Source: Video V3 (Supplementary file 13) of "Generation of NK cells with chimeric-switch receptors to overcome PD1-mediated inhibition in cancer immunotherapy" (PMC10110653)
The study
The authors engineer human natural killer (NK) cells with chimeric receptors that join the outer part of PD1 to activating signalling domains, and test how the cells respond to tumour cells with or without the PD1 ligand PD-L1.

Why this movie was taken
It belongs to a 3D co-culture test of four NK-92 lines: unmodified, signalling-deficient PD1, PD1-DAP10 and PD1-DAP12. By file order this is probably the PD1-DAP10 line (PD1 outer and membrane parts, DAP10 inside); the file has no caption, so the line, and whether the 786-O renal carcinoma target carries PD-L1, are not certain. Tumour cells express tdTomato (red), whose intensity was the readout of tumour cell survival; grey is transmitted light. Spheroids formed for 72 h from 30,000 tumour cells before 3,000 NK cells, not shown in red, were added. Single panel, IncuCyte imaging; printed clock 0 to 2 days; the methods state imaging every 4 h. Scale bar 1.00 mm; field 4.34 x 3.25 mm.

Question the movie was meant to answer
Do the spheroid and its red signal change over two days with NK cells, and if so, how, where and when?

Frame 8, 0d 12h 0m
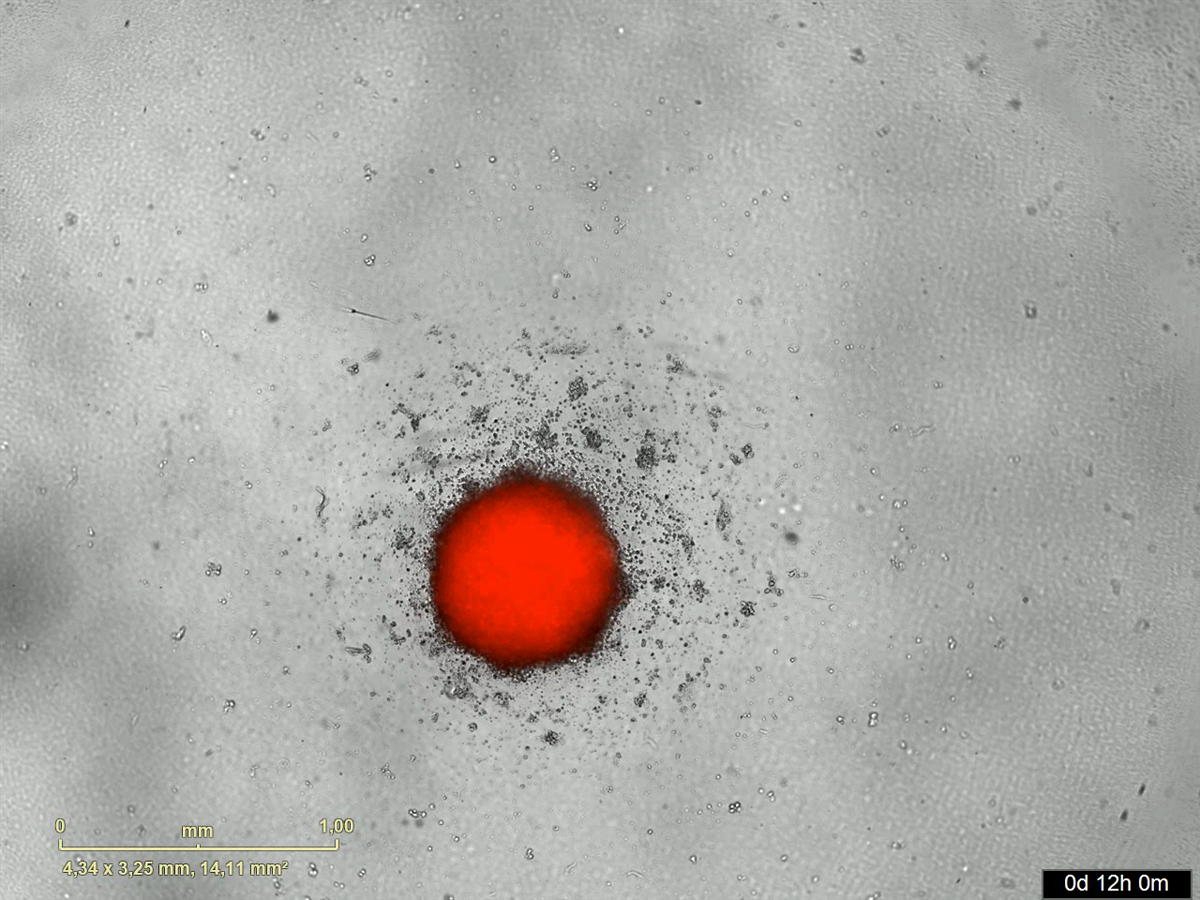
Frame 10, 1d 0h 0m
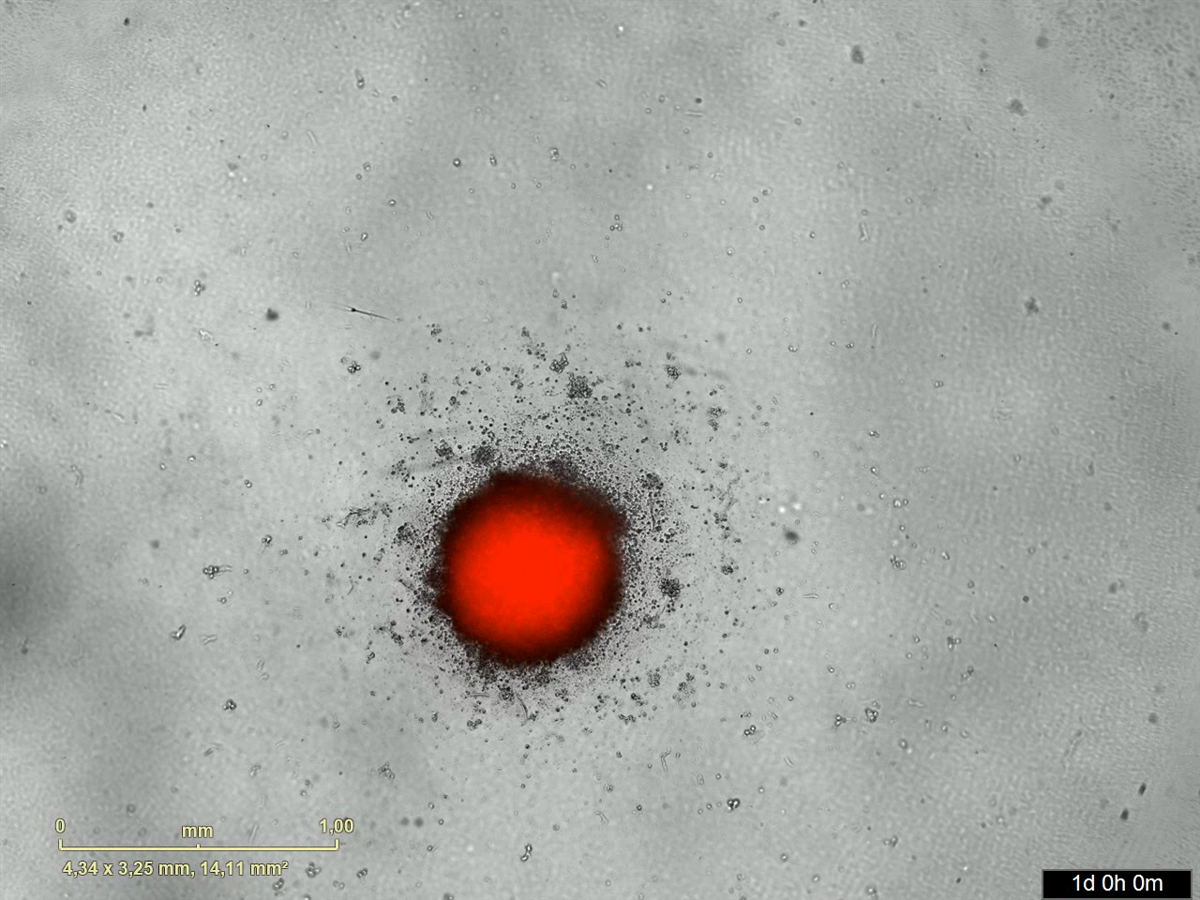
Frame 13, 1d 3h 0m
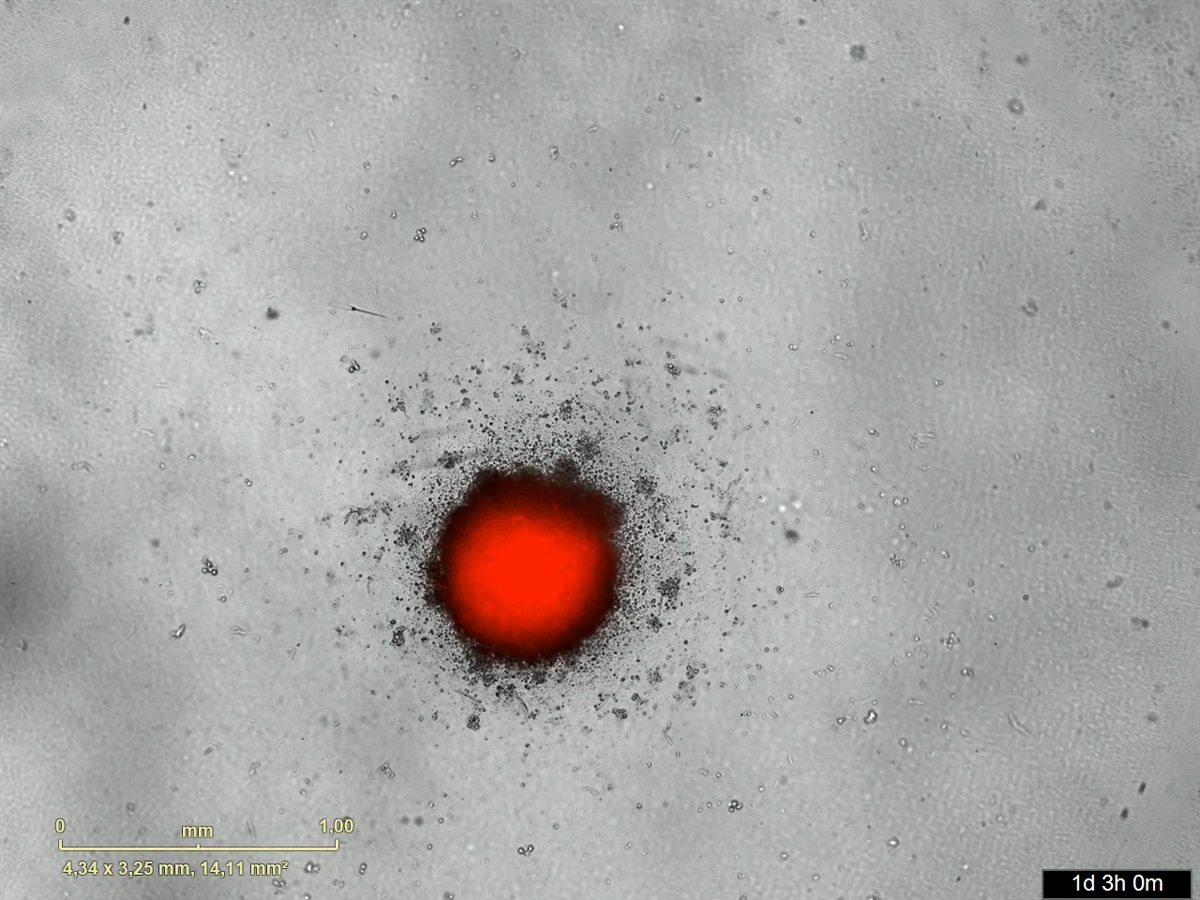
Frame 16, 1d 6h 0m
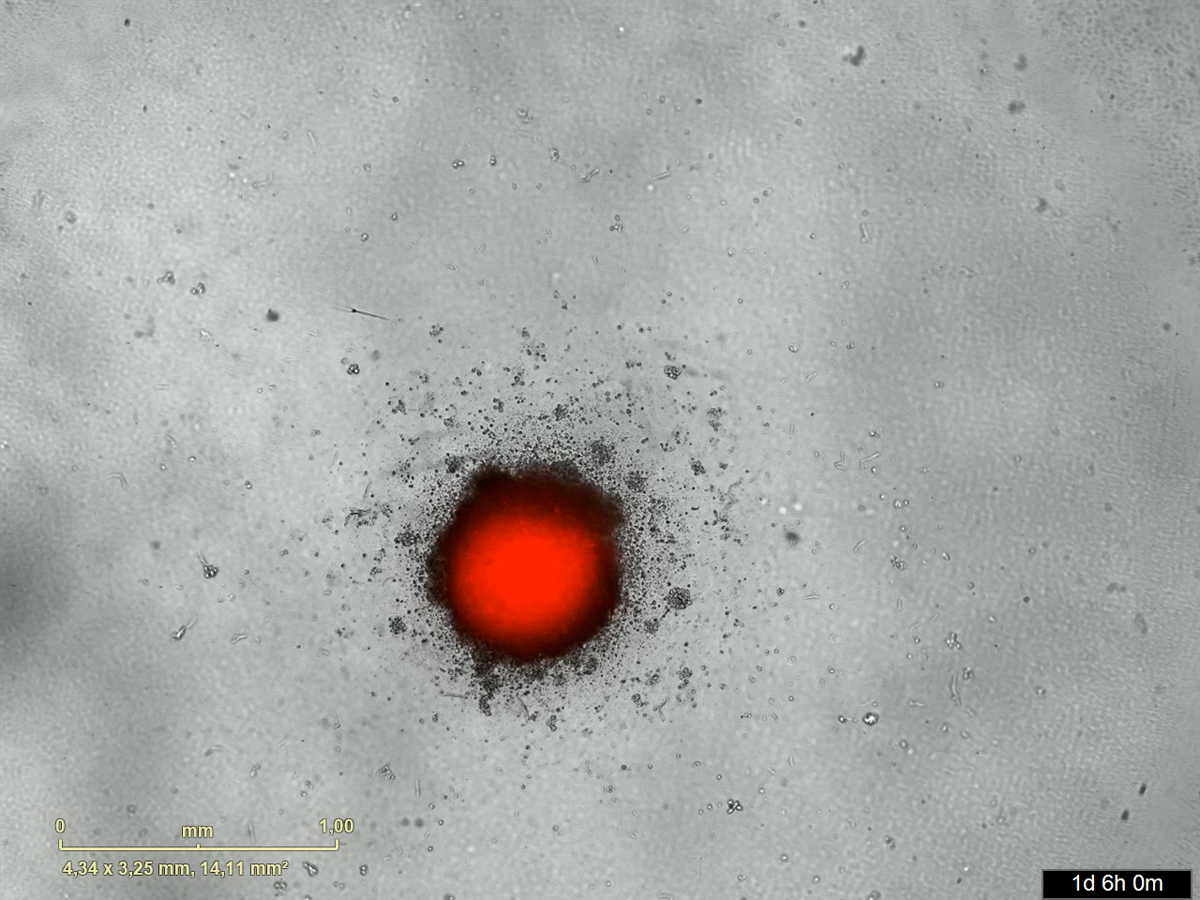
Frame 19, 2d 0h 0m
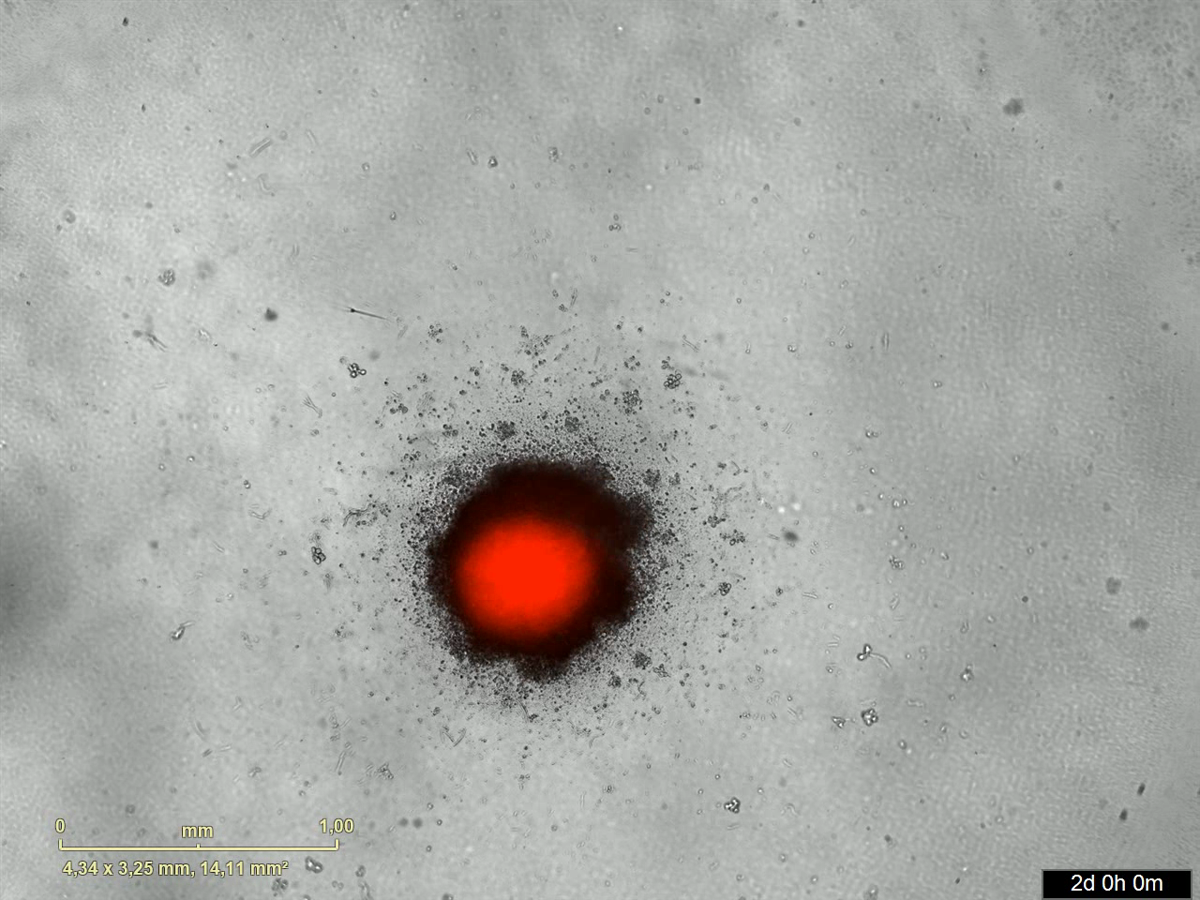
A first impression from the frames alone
The coat looks too bulky to be made of the added NK cells alone. Seen: the outer outline grows from about 0.66 mm to about 0.8 mm and becomes lobed, while the bright tdTomato core shrinks. Rough budget, assuming NK cells about 12 µm across: 3,000 cells occupy about 0.003 mm3. Growth of a full sphere from 0.66 to 0.8 mm would add about 0.12 mm3, roughly 40 times more. One or two divisions over two days would not close that gap. The same cells could fill a flat skirt: the added projected area is about 0.16 mm2, or roughly 1,400 cells in one layer. Inference: the coat is either a thin skirt of NK cells on the well floor, or mostly tumour material that has loosened, swollen or slumped outward as its adhesions failed. In the second case NK attack would be dismantling the spheroid as well as killing its cells. The budget also limits masking, because all the NK cells spread out would cover the spheroid's projection about once. The 0.8 mm figure is partly set by lobes, so the true gain is smaller.

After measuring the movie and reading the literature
Dark coat is probably largely fading tumour cells
In two of four wells a dark, faintly red coat grows around a shrinking tumour core; it is probably largely fading tumour cells mixed with NK cells, but the reader's forty-fold volume gap does not hold and no outward slumping was detected.

The weakest point first: the movies carry no NK label and no depth, and the one available test of tumour material moving outward came out negative. Tracking coat texture over six hourly steps in both coated wells gave median radial shifts of -1.0 to +0.8 px per hour with no steady outward trend, while an imposed 3 px expansion was recovered. Most late growth falls in 6 h gaps that cannot be tracked.

What is seen is sound. In the main well the silhouette grows from 0.671 to about 0.79 mm and becomes lobed while the bright core shrinks from 0.623 to 0.446 mm and ends off-centre. File 14 repeats this more weakly; files 11 and 12 barely show it, so 2 of 4 wells.

The reader's budget does not force the conclusion. A top view is not a spherical shell. Three thousand NK cells of 15 um, loosely packed, would make a layer about 60 um thick over all the area gained outside the old outline. Nearly half the diameter gain comes in the first six hours, before darkening, and some early growth occurs in weak-response wells. For the outer lobes, piled NK cells are the leading account: clumps dock where lobes first appear.

For the coat as a whole, tumour material is still favoured. About 60% of it lies inside the original tumour footprint. In both coated wells it is redder than detached clusters at equal distance from the core, although light scattered in a thick coat could mimic this.

The paper provides the best test. With PD-L1+ targets, NK cells were about 18% of recovered cells both for the DAP10 line and for unmodified NK-92, while dim tumour cells were about 23% against 3%. Proliferation did not differ between lines. Masking alone cannot explain dim cells after dissociation. Against this, within the DAP10 line the NK share is higher on PD-L1+ than on KO2 targets, and a KO2 spheroid with few dim cells still shows a dark lobe. Of 12 stills at 48 h, two show a heavy coat and several a partial one.

My reading: a mixed coat, fading tumour rim within, NK-rich clumps outside. Loosening and slumping are untested or unsupported. Enlargement of a spheroid with live core and dead rim under CAR T attack is already reported, so this adds a time course, not a principle. Labelled NK cells and optical sectioning would decide it.

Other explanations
1. Mainly NK cells, piled in several layers under the sphere's overhang. About 25% for the whole coat, about 50% for the part outside the outline, where it is the leading account. For: 3,000 cells of 15 um packed at 0.64 fill 0.0083 mm3, a 61 um layer over the 0.136 mm2 outside area (assumed sizes); docking clumps; no outward motion of coat texture. Against: coat inside old footprint, dim red, CD45+ share close to that of uncoated unmodified-NK spheroids.
2. One-layer NK skirt. Under 5%: deep coat green 7.7 v 84-96 in free clumps, display scale unknown.
3. Pure masking of live tumour by NK cells. About 10% as main cause. Against: dim tumour cells persist after dissociation (Fig 3F).
4. Focus, drift, saturation or threshold artefact. Under 5% as the whole effect: present at four settings and 2 of 4 wells lack it. The core is display-saturated and defocus may soften the edge.

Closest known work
Nearest: PMC8744335 (opened). CAR T cells made BT474 spheroids significantly larger, with live cells in the core and dead cells at the periphery; the authors suggest swelling and bound T cells, and warn size misleads unless dead cells are cleared. Same: enlargement, live core, dead/effector rim, same ambiguity. Differs: CAR T, 24 h endpoint. Left as new here: a 48 h time course with NK-92, off-centre core, and the distance-matched red comparison.
Others opened: PMC12520373, time-lapse NK killing with PI and area, no coat composition in passages read; PMC10047333 (25), NK plus BV6 'spheroidal decomposition'; PMC12311085 (34), 786-O spheroids with labelled NK cells, infiltration and size; PMC10982377 (35) and PMC11504426 (33), nothing on swelling or loosening in passages returned.

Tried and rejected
The 40-fold gap: rejected. It credits a spherical shell to a 2D silhouette, assumes solid 12 um cells, uses a lobe-set diameter and ignores early growth. Naive sphere gain is 0.100 mm3, 0.058 from the 6 h outline, 0.014-0.018 in files 11 and 12. Isolated round cells segment at median 19-20 um including optical rim.
Outward slumping by patch tracking: not found, control worked.
Loose dark area leaving the field (frame 2 -> 19): main -62%, file 11 -56%, file 12 -64%, file 14 -46%. It does not track the coat, but debris makes it too crude to be evidence.
Absolute NK count at frame 1 (about 2,050 objects): debris and multiplets. Opacity as layer count: display gamma unknown. Red as proof of tumour cells: scatter not excluded. Old-outline fit is poor in the uncoated wells.

